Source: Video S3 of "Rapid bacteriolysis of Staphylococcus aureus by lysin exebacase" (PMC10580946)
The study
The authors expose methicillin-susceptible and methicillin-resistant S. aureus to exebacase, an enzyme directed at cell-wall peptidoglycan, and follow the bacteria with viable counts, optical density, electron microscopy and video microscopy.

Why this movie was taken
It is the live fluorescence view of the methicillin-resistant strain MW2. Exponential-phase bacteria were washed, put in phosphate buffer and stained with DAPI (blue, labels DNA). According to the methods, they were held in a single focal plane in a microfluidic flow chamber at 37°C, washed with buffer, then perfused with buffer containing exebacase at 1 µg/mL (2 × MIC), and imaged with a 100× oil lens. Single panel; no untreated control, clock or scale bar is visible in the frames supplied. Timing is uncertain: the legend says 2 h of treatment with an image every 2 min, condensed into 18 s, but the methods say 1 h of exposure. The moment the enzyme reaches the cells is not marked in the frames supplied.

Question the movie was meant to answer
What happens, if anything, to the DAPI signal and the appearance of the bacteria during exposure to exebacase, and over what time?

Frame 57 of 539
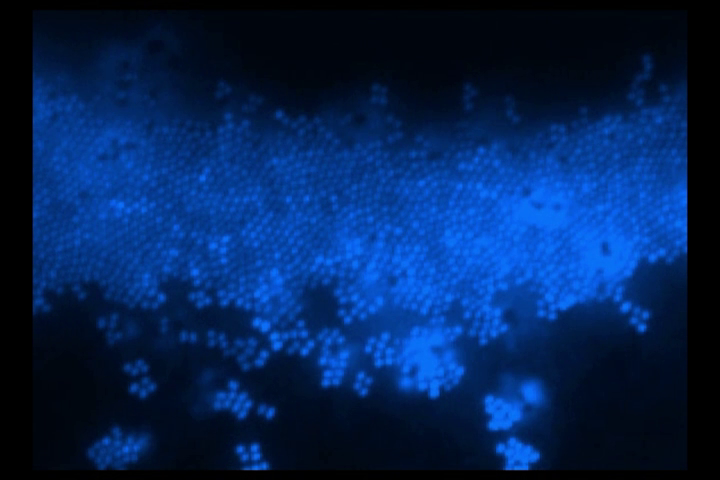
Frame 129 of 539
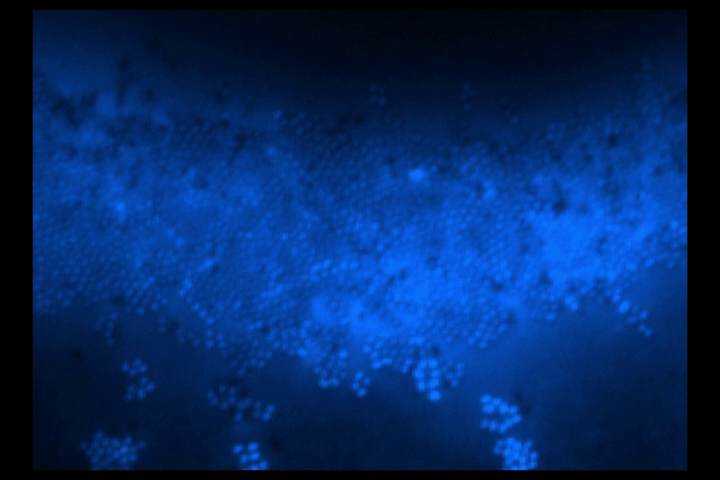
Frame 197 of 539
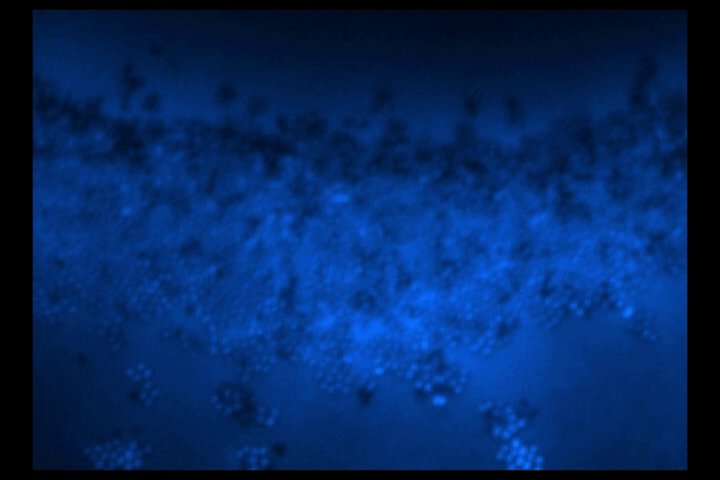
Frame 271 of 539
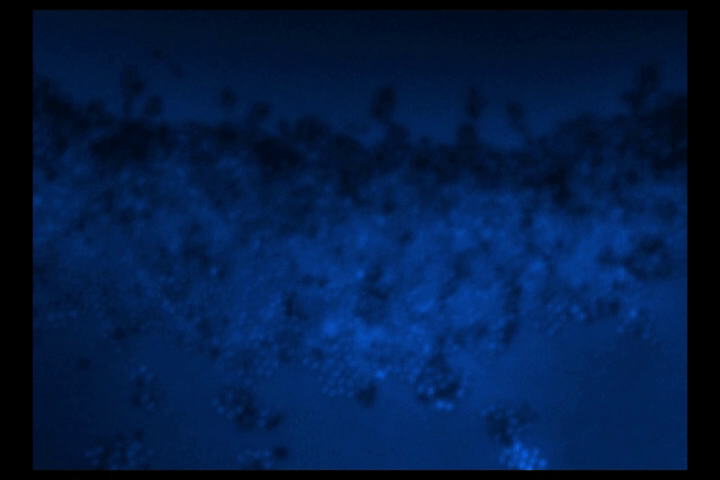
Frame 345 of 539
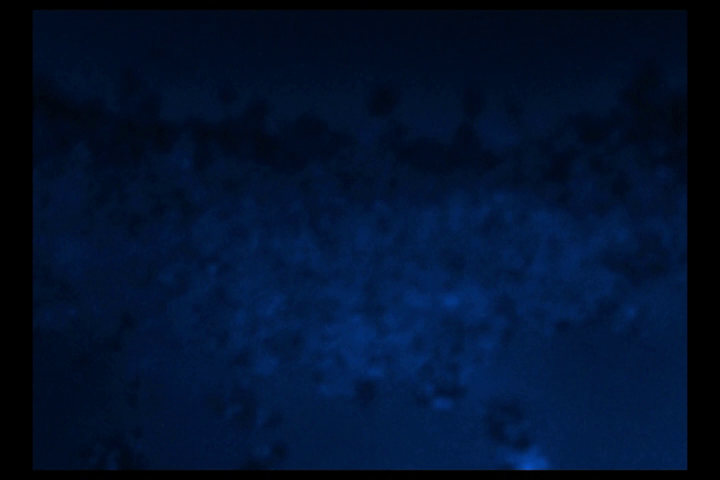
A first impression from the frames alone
Emptying advances as a front from one side, and the same polarity recurs inside small clusters. Seen: dark bodies first merge along the whole upper margin (123-200), then the dark zone thickens inward. Cocci on the lower edge and below stay stained longest. In at least two lower clusters, the part facing the band empties first while stained cocci persist on the far rim (154-277). Inference: small-molecule diffusion should equalise a cluster a few cells wide almost at once, so simple slow delivery does not easily give this polarity. A front could form if walls and fresh remnants bind and deplete the enzyme, so the population acts like an affinity bed in which first-met cells titrate it. Alternatives are an agent passed on by lysed neighbours, such as released autolysin, or a gradient of cell state. Sporadic early bursts away from the margin (21-57) do not fit a pure front, so two regimes may coexist.

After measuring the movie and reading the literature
Scattered cell emptying with a weak late gradient
When an enzyme bursts packed staphylococci, single cells empty at scattered times at every depth rather than as a clear advancing front, although the few late survivors are commoner away from the edge that looks dark first.

Staphylococci packed in a flow chamber lose their DNA stain under exebacase. The first reader saw the upper edge go dark, the dark zone thicken inward, and small clusters empty from the side facing the mass, and suggested enzyme is used up as it advances.

First, what failed. Seven lower clusters (94 cells) show no shared polarity, pooled correlation -0.04. Of 1203 band cells timed by their own contrast, the median loss is frame 151-175 at every depth, correlation 0.06, and early loss is 19-30% at every depth. Planted fronts gave 0.27-0.50 with the same tracks. The tests of mechanism (reversed flow, dose, labelled inactive enzyme) cannot be run here, and flow direction and enzyme arrival are not stated.

What remains is weaker. Cells still stained at frame 211 number 26 of 232 near the upper margin, 146 of 529 in mid-band and 141 of 457 deepest, with a partial correlation of 0.20 after allowing for starting brightness. Tracking degrades by then, and this is one movie.

The dark edge is real in the pixels but is not a clock. All 29 isolated cells above the band became darker than the haze beside them, and 23 still held at least 70% of their early intensity at that moment; the haze had risen 2.6-fold. I first took haze as the main explanation. Two checks went against that. Within the band, starting intensity does not predict loss time (0.02) and contrast runs slightly the other way (-0.15). For isolated groups the answer depends on how much haze is subtracted: with none, upper cells lose signal later; with half, there is no difference; with 0.7 to 0.85, upper cells lose it earlier, frame 163 against 223 at 0.7. The right fraction is unknown, so an upper-first order among isolated groups is plausible but unproven.

In sparse cells (S4, 516 cells), loss is scattered, without y gradient or neighbour correlation; strain and set-up differ.

The paper reports only rapid stain loss within 10 min and suggests debris protects survivors; its figure legends and supplement show no spatial analysis. Trapping of an endolysin by lysed walls is published for C. difficile, and peptide sequestration for E. coli. In seven searches no imaged lysin depletion front appeared among titles and openings shown.

Conclusion: scattered emptying with a modest late-survivor gradient of unknown cause. No support for a depletion front or for polarity inside clusters.

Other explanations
Contributions may overlap.

1. Haze contrast explains nearly all of the edge, about 20%. For: 23 of 29 upper cells inverted without large intensity loss. Against: the brightness tests in the band and the partial rho of 0.20.

2. Delivery or chamber-geometry gradient, about 20% as cause of the late gradient. For: upper groups earlier under haze subtraction 0.7-0.85 (6 of 7 lower group medians exceed all 7 upper medians at 0.7). Against: no difference at 0.5; flow side and arrival time are not stated.

3. Enzyme held by walls and remnants, about 10%. For: late survivors deeper; a C. difficile endolysin is anchored to remnants. Against: no within-cluster polarity, no shift of median or early loss. Needs labelled enzyme, dose change or reversed flow; none can be run on this movie.

4. Debris shielding, about 10%. For: proposed in the paper. Against: outlying lower clusters are not enclosed.

5. Agent passed by lysed neighbours, about 5%. For: nearest-neighbour correlation 0.12 (chance limit 0.08). Against: tiny, shared haze could produce it, absent in S4.

6. Bleaching or focus alone, under 5%. Against: single dark cocci beside bright neighbours.

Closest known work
Nearest: PMC9045149 (opened in passages). The wall-binding domain of a C. difficile endolysin slows diffusion through agar with debris, anchors enzyme to post-lytic remnants and prevents a second round of lysis. Same: the mechanism the first reader proposes. Differs: bulk assays, other enzyme and species, no imaging of cell order.
PMC10580946 (source, opened): same movie; debris protection proposed; no spatial analysis.
PMC6298785 (opened in passages): E. coli absorbing LL37, sparing others; timing varies by about 30 min between cells.
PMC12467774 (opened in passages): review of peptide sequestration by dead cells.
What is left as new: only the descriptive single-movie late-survivor gradient; its cause is open.

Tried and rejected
My first conclusion, that the edge is mainly a haze artefact, was narrowed after checks. Raw intensity without haze subtraction reverses the upper/lower order (487/415), so no single uncorrected measure is safe. Global phase correlation gave spurious drift; the first tracker returned nothing. The tracker matched a peak for about 44% of positions at f127 and 20% at f199, partly because cells are lost; random errors would dilute a gradient. Planted fronts reuse these tracks on top of real losses, so they do not test every error, and a weak or late front could be missed. Fixed-threshold peak counts show more survivors below but favour brighter cells and exceed 1. Frames 380-403 are whole-field brightness jumps. The reader's farthest cluster is two touching clusters: upper D (median f217) empties before lower E (f355), which agrees with the reader between clusters, but D itself has rho 0.09.

